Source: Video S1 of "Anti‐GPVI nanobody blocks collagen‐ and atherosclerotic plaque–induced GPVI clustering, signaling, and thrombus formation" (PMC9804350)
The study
The authors compare how human platelets respond to homogenate pooled from ten human carotid atherosclerotic plaques and to fibrillar collagen type I, and test nanobodies (small single-chain antibody fragments) against the platelet collagen receptor glycoprotein VI (GPVI).

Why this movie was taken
It belongs to the basic comparison of the two surfaces; no nanobody treatment is mentioned for it. Washed platelets from healthy donors were loaded with 1 µM Oregon Green 488 BAPTA-1-AM, a calcium indicator dye (shown in grey, brighter when calcium inside the cell rises), and left to spread for 45 min on coated glass-bottom dishes before imaging. Two panels play side by side: left, plaque homogenate (500 µg/ml); right, fibrillar collagen I (10 µg/ml). The panels show separate fields of live-cell fluorescence. One image per second for 2 min; the printed clock reads min:s, from 00:00 to 02:00. Scale bar 20 µm.

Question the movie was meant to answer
What does calcium do over time in individual platelets spread on each surface, and do the two surfaces differ?

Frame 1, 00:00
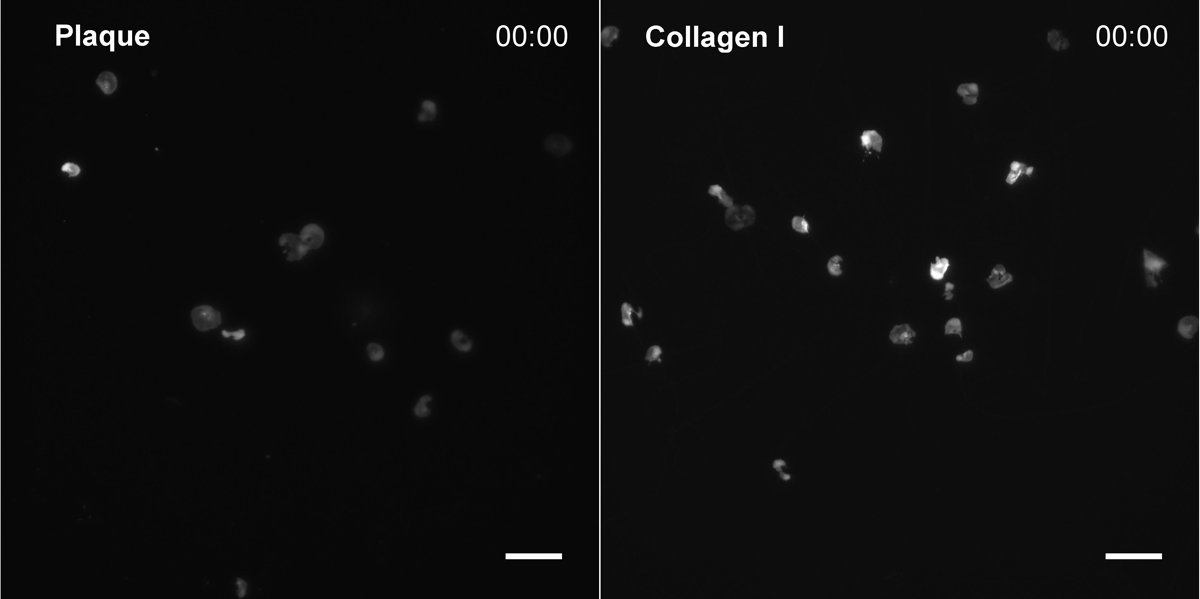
These are human platelets that have adhered to and spread on two surfaces that engage the collagen receptor GPVI. From other work, GPVI clustered on collagen signals through its partner FcR gamma-chain, Syk and PLCγ2. The IP3 this makes releases calcium from the dense tubular system, and store depletion then opens Orai1 channels in the plasma membrane. Pumps return the calcium to the stores or out of the cell, so a platelet can either oscillate or hold a raised level. Calcium drives actomyosin contraction, granule release and integrin activation, and sustained high levels promote procoagulant conversion [PMC8910683]. The movie asks which pattern persists after 45 minutes on each surface.

At this moment the cells are already flattened, many to about 10 µm across. On plaque most are rounded or notched and fairly uniformly dim, with one compact bright cell. On collagen more cells are bright and angular. Very faint threads, most likely the collagen fibres, curve beneath and between these cells, so their straight edges and points are probably where they grip fibres; no such threads show on plaque. Collagen platelets may therefore hold higher calcium, but this single-wavelength dye also brightens with uneven loading and cell thickness, and each panel is one field. Changes within each cell over time will be the better evidence.

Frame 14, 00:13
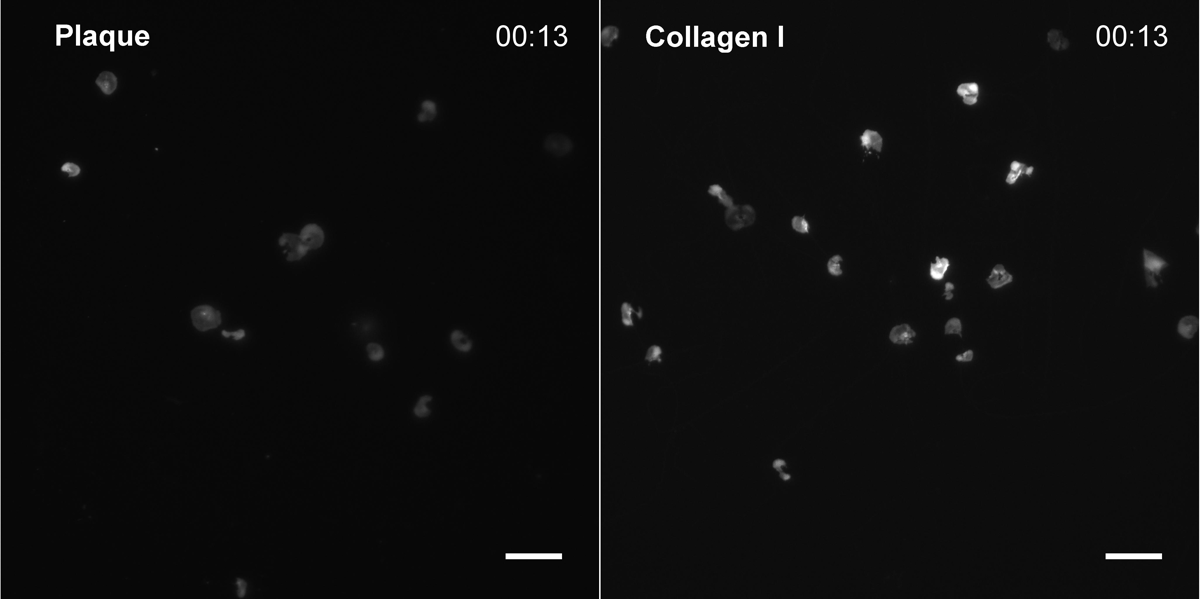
One platelet on collagen fires a sudden calcium rise. It holds a steady, modest level for about 11 seconds, then brightens about 2.5-fold throughout its body within two seconds while its outline stays the same. A change this fast in one cell cannot come from dye loading or gradual spreading, so it is probably a burst of IP3-driven release from the dense tubular system, perhaps with calcium entry added. Its nearest neighbours do not follow. An angular platelet some 65 µm away has begun a gentler rise since 00:12, but at that distance a shared wave of released ADP or thromboxane is unlikely, so the trigger seems to lie within each cell.

Several collagen platelets that started bright are meanwhile losing calcium. A spade-shaped one drops by about a third and three others by 11–15%, whereas steady cells lose only about 1%, so bleaching explains little. They are probably recovering from rises that came before the recording. On plaque no cell spikes; the compact bright platelet falls by about a quarter, and a small elongated platelet dips by about a third between 00:10 and 00:13 within an unchanged outline, as if its pumps briefly outran entry and release.

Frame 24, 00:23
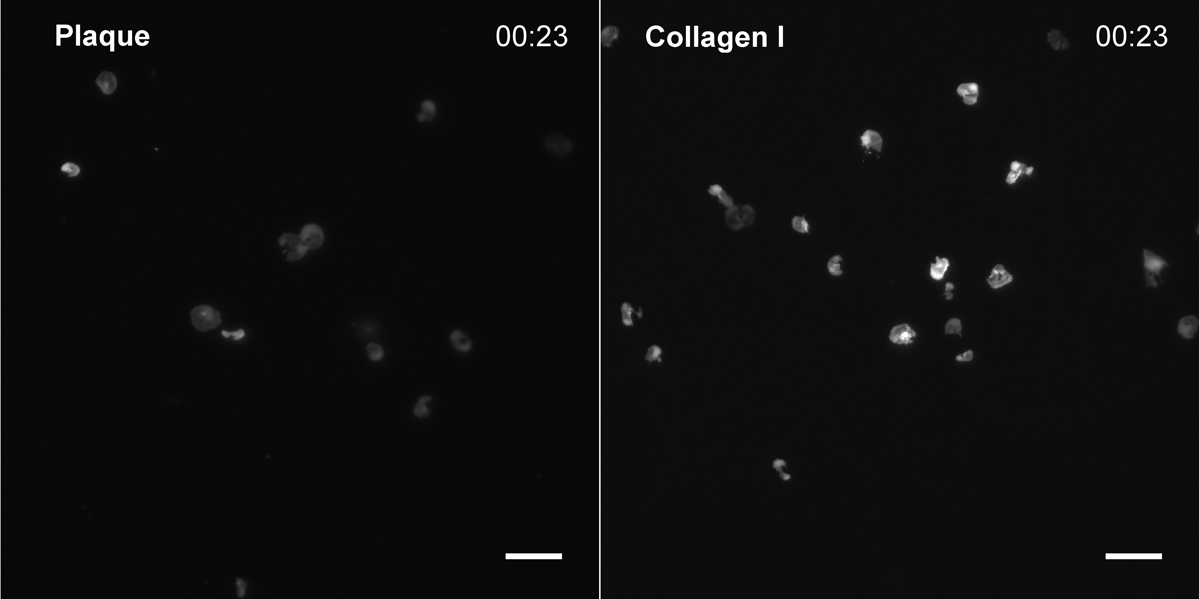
A second sharp burst of calcium appears on collagen: a broadly spread platelet stays modest until 00:21, then brightens steeply by 00:23, most strongly over its centre. The rise is probably another burst of store release. The bright centre may reflect release there, or simply the thicker cell body holding more dye.

The angular platelet, about 40 µm away, behaves differently: its calcium signal climbs over about four seconds to nearly double by 00:16 and has lost only a tenth of that rise by 00:23. Calcium entry balancing the pumps could sustain such a step. The platelet that fired first is already easing, with about 70% of its rise left. The three cells began at different moments while others nearby did not join, which again favours cell-autonomous triggers over a shared released signal.

Plaque platelets fire no burst but are not silent. The small elongated cell recovers from its dip by about 00:16 and then holds its former level, so its calcium can fall and be restored within a few seconds. A blurred, probably loosely attached platelet brightens faintly around 00:20 as it comes closer to focus, so that change need not be calcium.

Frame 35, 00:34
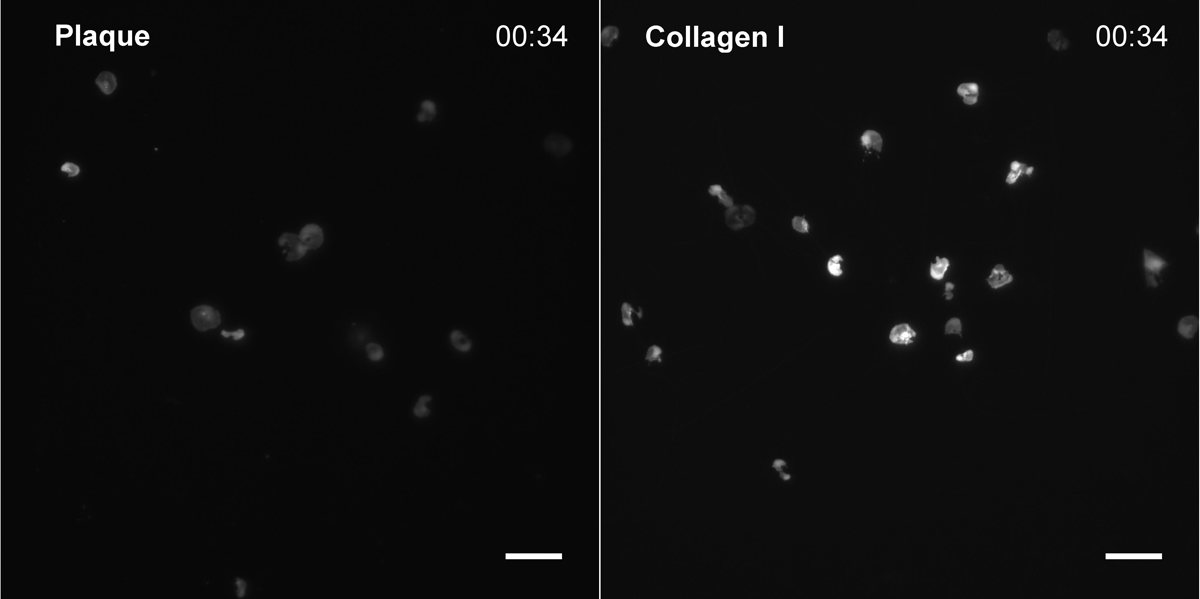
Calcium signalling on collagen continues as separate bursts in single platelets, rising fast and clearing slowly, and one cell now signals again before it has recovered. The platelet that fired first loses about half its rise by 00:25, then climbs back to nearly three-quarters of it by 00:30, probably through renewed store release. The broadly spread cell peaks around 00:24 and still keeps three-quarters of its rise at 00:34. Pumps probably outpace release only slowly there, perhaps because calcium entry persists; this high-affinity dye also saturates early, which can prolong the apparent decline.

Three more platelets join. A small cell below that cluster doubles between 00:28 and 00:29. The spade-shaped platelet next to it, which had been dimming since the start, brightens by about 30% from 00:31 to 00:33. Their closeness in place and time could reflect a local signal from one to the other, or chance. A notched platelet stays modest until 00:31, then fires across its whole body by 00:34, keeping its outline. Such a jump fits regenerative store release, in which calcium sensitises IP3 receptors to open further. Other cells in the cluster do not fire.

Plaque platelets produce no comparable burst. The blurred one now looks fainter and shifted, so its earlier brightening was more likely movement than a calcium transient.

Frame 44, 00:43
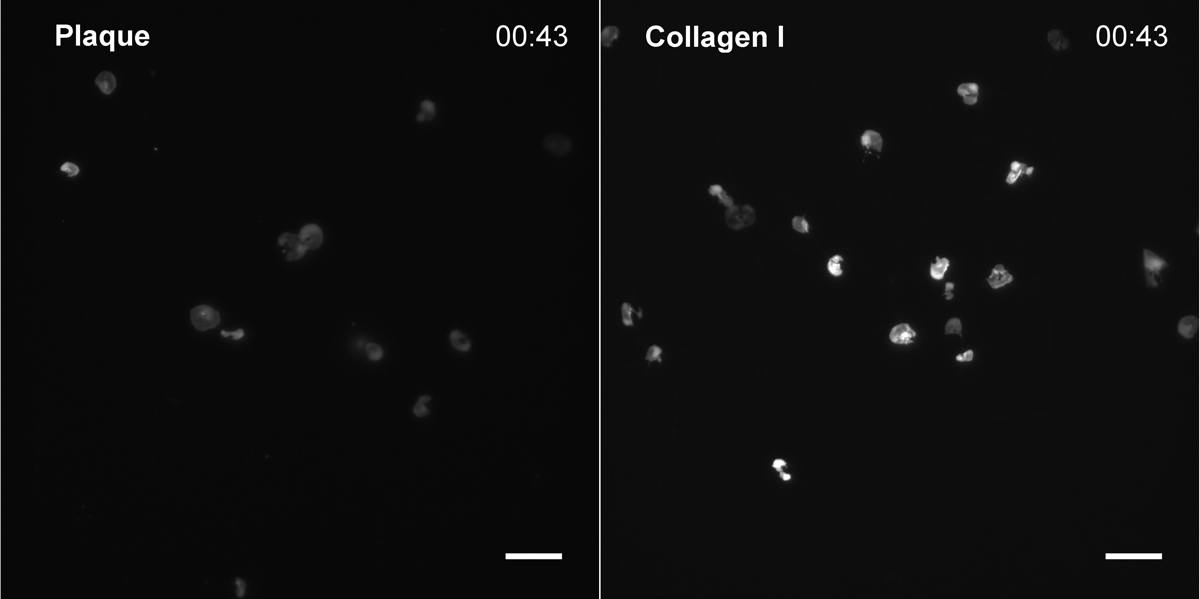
An isolated platelet on collagen now fires a calcium burst, the strongest evidence so far that these cells trigger themselves. This two-lobed cell, roughly 60 µm from its nearest neighbour in view, stays modest through 00:37, jumps at 00:38, nears its maximum by 00:39 and is still high at 00:43. At that distance, ADP or thromboxane from another cell is an unlikely trigger, though the cell could still respond to its own. Local GPVI signalling pushing IP3 past the threshold for store release is more probable.

The two lobes were equally bright before firing, yet at 00:38 the larger has doubled while the smaller has gained only about a third; one second later both are near maximum. Release therefore probably began in the larger lobe and spread through the narrow bridge. Thickness cannot easily explain a difference in timing.

The notched platelet keeps about four-fifths of its rise some nine seconds after firing, while the broadly spread and small cells ease slowly, so clearance stays much slower than onset. The spade-shaped cell's small rise is gone by about 00:38, so recovery is not slow in every cell.

Plaque platelets still show no burst; the blurred cell's change again looks like movement.

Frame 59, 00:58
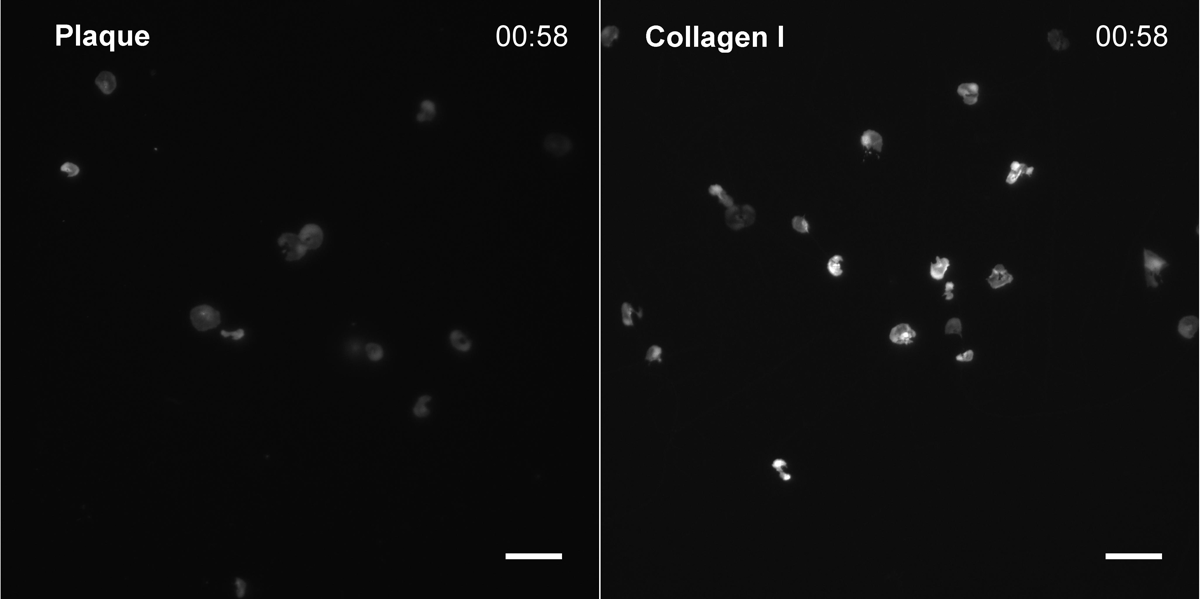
Calcium on collagen is now mostly being held or slowly cleared, with two cells adding rises. The isolated two-lobed platelet keeps about 70% of its rise at 00:58, some 20 seconds after firing, and the notched platelet about the same after some 24 seconds. Calcium entry or repeated release probably offsets the pumps, although dye saturation could hide an early fall. The broadly spread cell is down to half its rise and the small cell below it to a third.

The platelet that fired first climbs again between 00:44 and 00:46, its second partial recharge since its burst. Slow plateaus and repeated releases therefore coexist on the same surface: some cells decay steadily, while this one keeps oscillating on a raised level.

One small, segmented platelet, tucked against the brightest cell of the cluster, steps up slightly around 00:42, then brightens strongly between 00:46 and 00:48, mainly in one segment, and remains raised. The bright cell touching it only goes on dimming, and the spade-shaped platelet a few micrometres away stays low, again arguing against a locally shared signal.

Plaque platelets show no burst. The compact and elongated cells continue to dim slowly, and the blurred cell merely shifts again.

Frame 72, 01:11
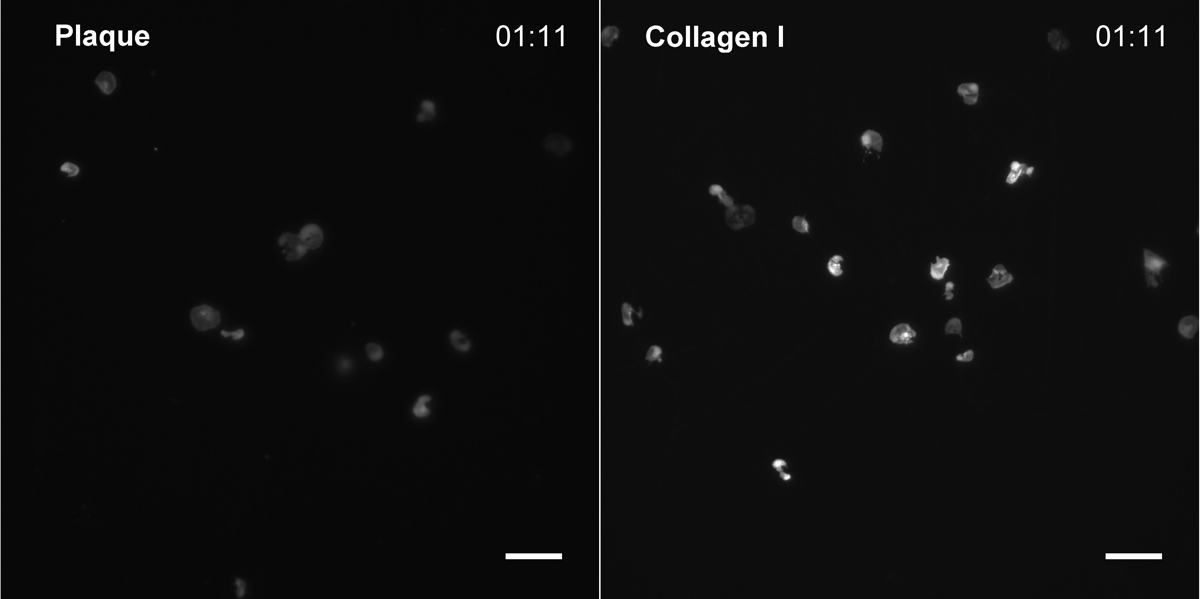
A platelet on plaque now fires the first clear calcium burst seen on that surface, so calcium signalling there is sparse, not absent. The C-shaped cell stays dim through 01:10, then more than doubles in brightness across its body by 01:11 with the same outline and focus. Its plaque neighbours stay steady. The rapid onset resembles the collagen bursts, so plaque can probably also drive enough IP3 production to trigger store release; other work finds that plaque collagen activates platelets mainly through GPVI [PMC4452546], but the receptor is not tested here. The rise has only just begun, so its peak and duration are unknown.

On collagen no new cell fires, and the cells diverge in how they recover. The platelet that fired first makes one more small rise around 01:02 and is then almost back to its starting level by 01:11, a minute after its burst. The small segmented platelet dims noticeably by about 01:07, its pumps probably now outpacing release and entry. The isolated two-lobed cell is falling more slowly, with about 60% of its rise left 33 seconds after firing, which fits continued calcium entry.

The blurred plaque cell drifts several micrometres away from its neighbour, confirming that it is loosely attached.

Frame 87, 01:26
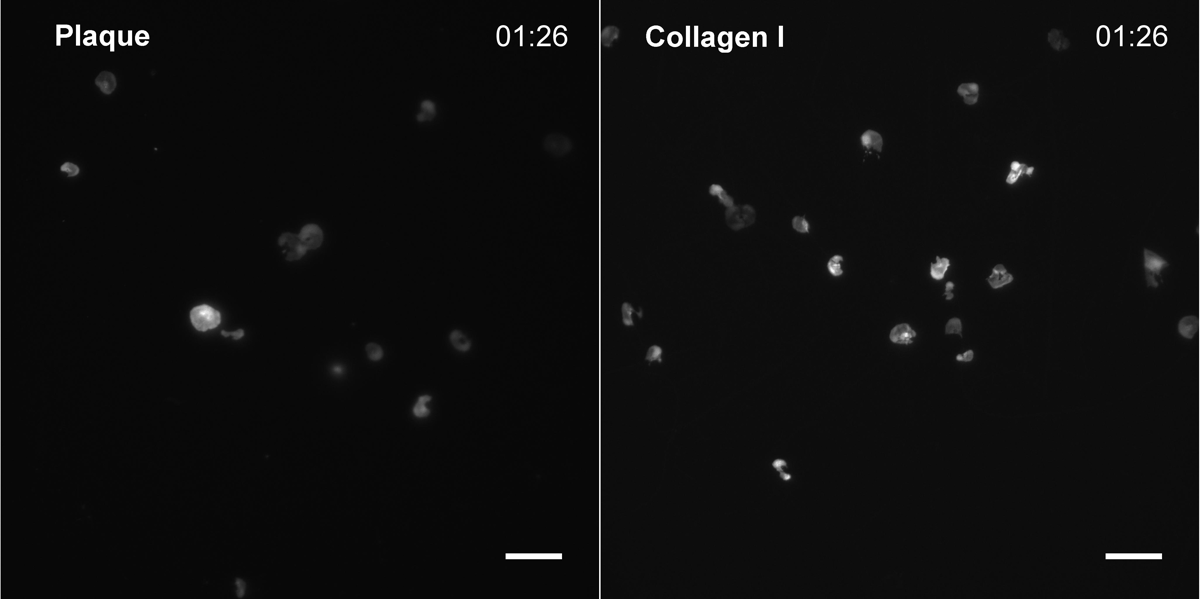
A well-spread round platelet on plaque fires the strongest calcium burst yet on that surface, and the C-shaped cell shows that plaque platelets can fire twice. The round cell stays dim until 01:22, creeps up over three seconds, then jumps across its whole body at 01:26 to nearly four times its resting signal, with its outline unchanged. The slow foot before the jump suggests calcium building to the threshold for regenerative store release. The small elongated platelet almost touching it does not follow, which again suggests a cell-autonomous trigger. The central spot was already brighter before firing, so it probably marks thicker cytoplasm and not the site of release.

The C-shaped cell peaks at 01:12, eases to about a third of its rise by 01:21, then leaps back almost to its peak within one second. Its stores must still have held releasable calcium, so this is a two-spike oscillation and not a single plateau. Plaque platelets therefore have filled stores and working release machinery, and their quietness probably reflects rarer triggering, not an inability to respond.

Collagen platelets show no new burst. The one that fired first is back at its starting level by 01:14, and the two-lobed cell has lost almost two-thirds of its rise 48 seconds after firing, so even the long responses are clearing.

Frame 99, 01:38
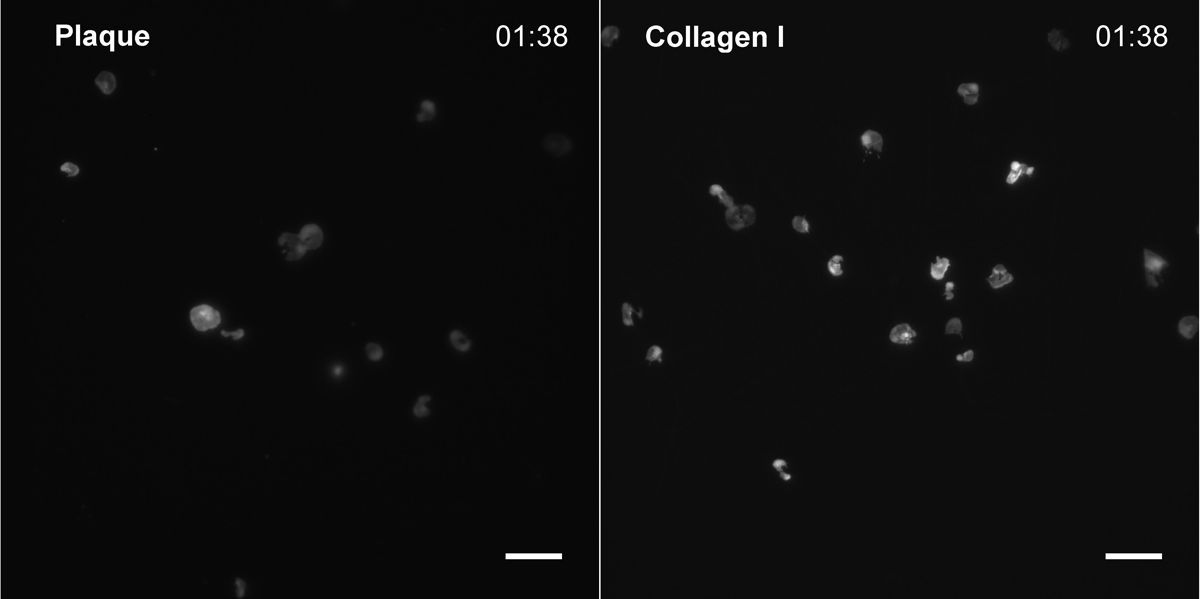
Both responding platelets on plaque are now clearing calcium, but at different speeds. The C-shaped cell stays raised until about 01:28, falls sharply by 01:30 and is close to its dim resting level by 01:34, with outline and focus unchanged. Its pumps have probably overtaken release and entry once IP3 fell. The whole two-spike episode lasted about 20 seconds. The well-spread round platelet eases unevenly from its 01:26 peak and still has more than half its rise at 01:38. Continued entry or release may be slowing its recovery, although dye saturation could hide part of the fall. Its elongated neighbour stays quiet throughout.

On collagen the small segmented platelet fires a second time. It had returned to rest by about 01:20, and between 01:30 and 01:34 it climbs again to about half its first height and stays there. Recovery between the two rises, some 45 seconds apart, means that this cell oscillates slowly. The long responder is fading: the two-lobed cell has only about a quarter of its rise left one minute after firing, so its signal is a slow decay and not a lasting plateau. A dim round platelet, until now silent, begins a slight rise at 01:37.

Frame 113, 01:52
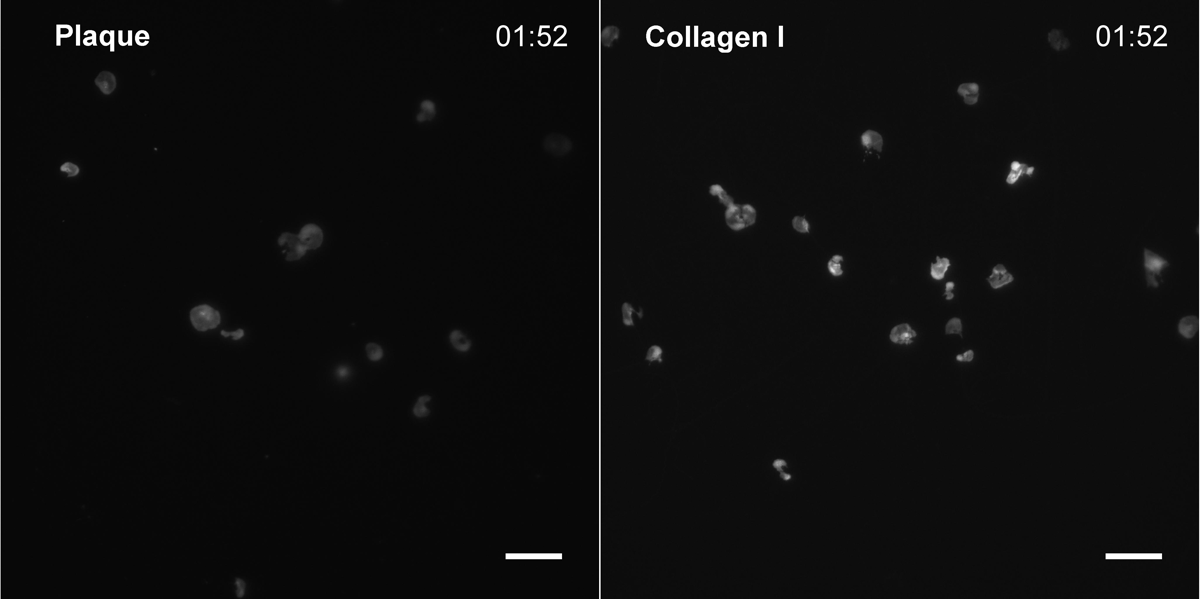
Calcium is clearing in the well-spread round platelet on plaque while a round platelet on collagen fires repeatedly. The plaque cell goes on easing unevenly until about 01:49, when rather more than half its rise remains, then drops quickly to about a fifth by 01:52, its outline unchanged. Entry or small repeated releases probably balanced the pumps for some 20 seconds, then faded; dye saturation may make the drop look more abrupt than it is. The C-shaped cell has not fired again.

The collagen platelet, dim until 01:36, jumps to more than three times its resting signal at 01:39. It falls to about a third of that rise by 01:46, fires again at 01:48, falls to a quarter by 01:51 and fires a third time at 01:52. Spikes four to nine seconds apart fit repeated cycles of IP3-receptor opening, closing and store refilling. The outline stays the same throughout. The elongated platelet touching it shows no matching rises beyond stray glow, so even direct contact does not visibly pass the signal on.

The two-lobed cell is nearly back to its starting level 74 seconds after firing. Its smooth decline contrasts with the spiking cell, so platelets on the same collagen use both patterns.

